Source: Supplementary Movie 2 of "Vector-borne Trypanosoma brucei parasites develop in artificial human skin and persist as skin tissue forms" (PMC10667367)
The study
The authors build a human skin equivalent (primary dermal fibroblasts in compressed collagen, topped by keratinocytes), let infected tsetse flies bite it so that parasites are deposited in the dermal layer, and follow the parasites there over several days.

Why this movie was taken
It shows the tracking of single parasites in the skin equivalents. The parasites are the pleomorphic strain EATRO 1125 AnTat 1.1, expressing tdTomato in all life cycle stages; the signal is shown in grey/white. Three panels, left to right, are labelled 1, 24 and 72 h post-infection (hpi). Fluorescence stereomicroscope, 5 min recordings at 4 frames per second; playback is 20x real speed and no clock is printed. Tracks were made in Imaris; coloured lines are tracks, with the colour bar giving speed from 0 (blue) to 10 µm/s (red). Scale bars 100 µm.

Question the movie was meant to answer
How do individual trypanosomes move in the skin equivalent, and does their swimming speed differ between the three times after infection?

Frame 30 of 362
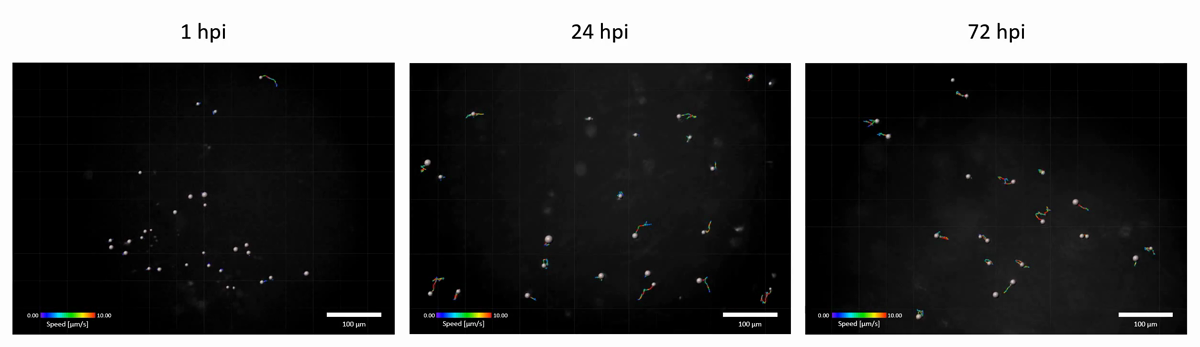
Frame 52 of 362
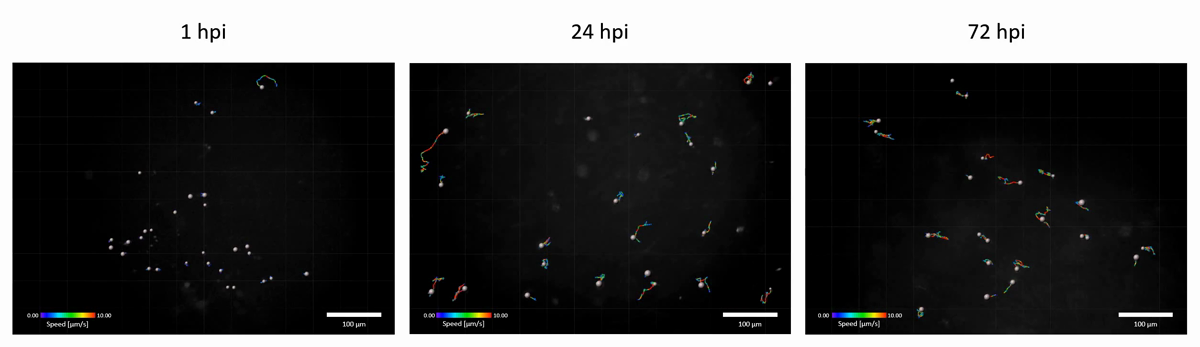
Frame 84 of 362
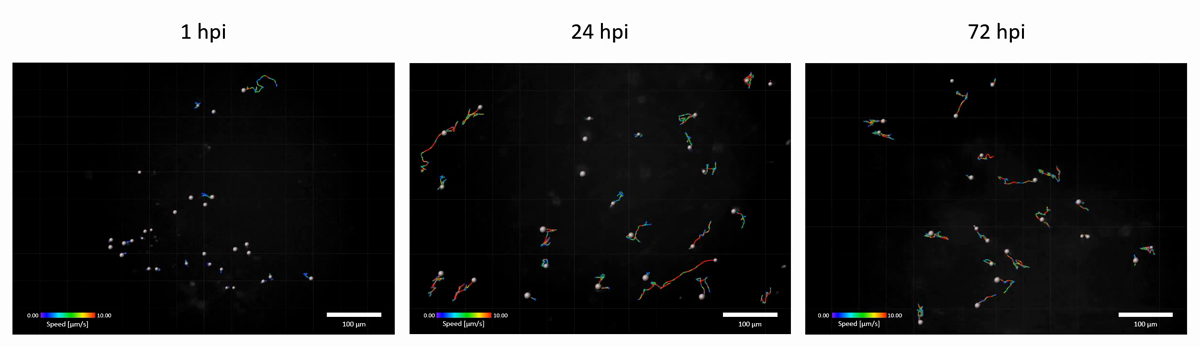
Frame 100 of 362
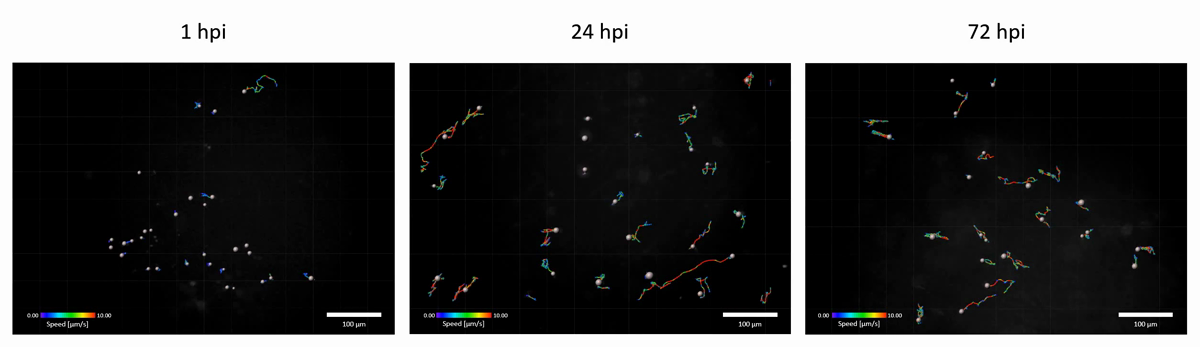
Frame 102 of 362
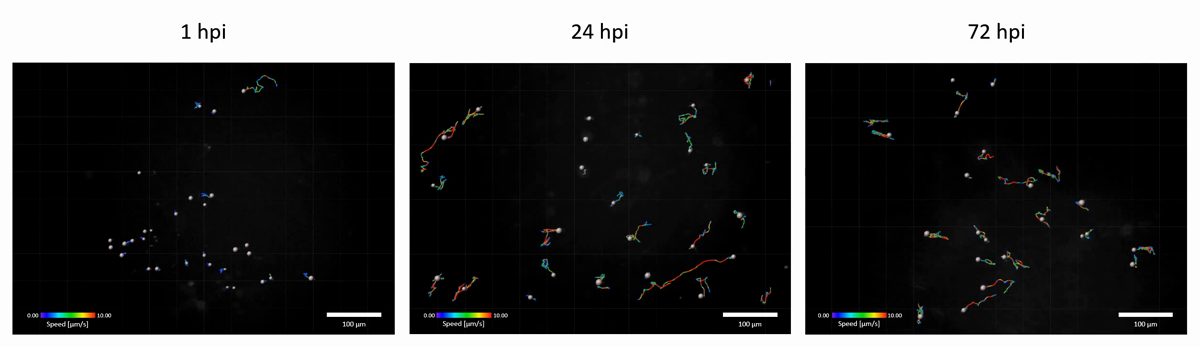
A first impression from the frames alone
The same passage is crossed slowly at first and quickly later, as if the path had been conditioned. Between about frames 30 and 188 this cell works its way along the line in small, mostly low-speed steps, and then lingers at the far end. From about frames 327 to 362 it goes back along nearly the same ground in fast segments, reverses, and then passes its old starting end toward the neighbour's track. This is within one cell and one place, so differences between cells or regions do not explain the change in speed. It could mean that the first passage loosened or widened the collagen gap. The cell may instead have changed its flagellar beat or be using a parallel gap. The notes raise path widening only for different cells sharing routes.

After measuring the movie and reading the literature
Parasite's fast return does not show path conditioning
One sleeping-sickness parasite in artificial skin re-crossed about 15 µm of its route roughly four times faster than it first came, but it ran just as fast on ground it had never visited, and among 31 other parasites that repeated a stretch the later trip was not reliably faster.

A parasite in the skin equivalent at 24 hours moves down a steep line about 40 µm long, pauses at the bottom for most of the recording, then comes back quickly. The reader saw this correctly in outline. The middle 15 µm took 9.9 s on the first descent (1.6 µm/s net), and all three later crossings ran at 6.5-6.9 µm/s. Field drift is excluded.

Whether the collagen was opened by the first passage cannot be tested directly: neither collagen nor depth is visible. What can be tested speaks against it. The first descent was stop and run, and its lower third was crossed at 5.2 µm/s, no slower than two of three later crossings. Two of the three fast middle crossings run 4-5 µm to one side of the old line. At the end the parasite ran at up to 10.6 µm/s beyond its old starting point, on new ground, which the reader named as a refutation.

Other parasites were asked the same question. Counting every cell that repeats a 13 µm stretch, 22 of 33 were on average faster later, a lean that counts against me (p 0.08). Without this cell it is 20 of 31 (ratio 1.06, p 0.33), and 17 of 31 (1.03, p 0.68) once time-order bias is removed. A place-by-place test gives 0.98 in 16 cells at 24 h and 0.95 in 14 at 72 h; it would find a doubling, but not a 1.5-fold gain. Large speed differences at one place are common both ways: 28 of the 33 cells had some later crossing at least 2.5 times faster, and 24 one at least 2.5 times slower.

Something about this cell did change. Its drawn sphere tripled in area, starting before the return, the largest such rise of 24 long tracks. Depth, orientation, detection or a track handed to another cell could do this. The fluorescence is then too dim to check. No other drawn spot came closer than about 45 µm in the sampled frames, so a swap with a tracked neighbour is unlikely.

The best explanation is a switch from a slow, perhaps trapped, spell to a fast one; its cause is untested. T. brucei is known to alternate tumbling and runs (PMC4752354) and to reverse in collagen (PMC3499580). A fish trypanosome can enlarge spaces between tissue cells (PMC6759355), so widening is possible, but nothing here shows it. The source paper plots only mean and maximum speed per cell (Fig. 3d), and the text read does not mention revisits.

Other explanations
(a) Change of depth or parallel gap. For: 4-5 µm side offset on two of three fast crossings; sphere tripling that begins before the return. Against: sphere size was not shown to follow blur (rho 0.26, p 0.27, 19 cells); the first ascent lies on the old line. About 40%, overlapping with the main explanation; depth is untested. (b) Track passed to another cell, or mis-joined spots. For: gaps up to 20 acquired frames were bridged and tracks hand-corrected; raw signal invisible late; sphere change is the largest of 24 tracks. Against: positions continuous through 313-329; from frame 280 on, only one other drawn spot came within 32 px, about 24 px (45 µm) away, and it persists. An untracked cell is not excluded. About 10%. (c) Path conditioned by the first passage. For: 3 of 3 later middle crossings faster; 22 of 33 cells lean that way (p 0.08). Against: fast on new ground, offset line, fast first pass of the lower third, and no significant effect in the 31 other cells. Steps onto new ground are faster than onto revisited ground (24 hpi 3.38 vs 1.88; 72 hpi 2.77 vs 2.02 µm/s), though dwelling biases this. About 5%. (d) General speed-up with time: rejected, 24 hpi mean 2.52 falling to 2.06 µm/s. (e) Stage drift: rejected.

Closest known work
Nearest: PMC4752354 (opened, passages): T. brucei 'intermediate' swimmers alternate runs with tumbling inside a 25 µm circle, and tumblers briefly reach the speeds of persistent swimmers. Same alternation; differs in being in blood and over seconds. PMC3499580 (opened, passages): in collagen networks and narrow pillars about half of persistent swimmers go backwards, read as trap escape; same reversal in collagen, no revisit speeds. PMC6759355 (opened, passages): T. carassii drilling in zebrafish tissue can enlarge the space between host cells; nearest support for widening, but another species, cells not collagen, no faster second pass. PMC10205706 (opened, passages): malaria sporozoites in skin alternate high- and low-motility modes; another organism. Not opened, abstracts only: PMC6502825 (bacterial hopping and trapping), PMC10729874 (confinement primes tumour cells). Path-reuse search found no trypanosome case. Left as new: only the wide same-place speed variation in skin-equivalent tracks, which follows from the known alternation.

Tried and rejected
Spot tracking in all panels; place-by-place comparison with circular-shift null and synthetic control: no effect. Whole-crossing comparison: 22 of 33 lean to faster later (p 0.08), so it was repeated without the target, with time-reversed tracks and 18 settings: no significant effect. One other 24 hpi cell, near (470, 283), did beat its null in a check (later 4.64 vs 2.12 µm/s), and one 72 hpi cell was borderline (p 0.05); conversely two or three 24 hpi cells were significantly slower later (p of being faster 0.998-1.0). New versus revisited ground: biased by dwelling. Time trend: none upward. Sphere size as blur read-out: not established. Late raw signal: unreadable. The first script ran out of memory, rerun in a check. My linker breaks and sometimes joins tracks and lost the target at 334; its last part was rebuilt from its isolated spot. These are automatic tracks, not the authors' Imaris data.

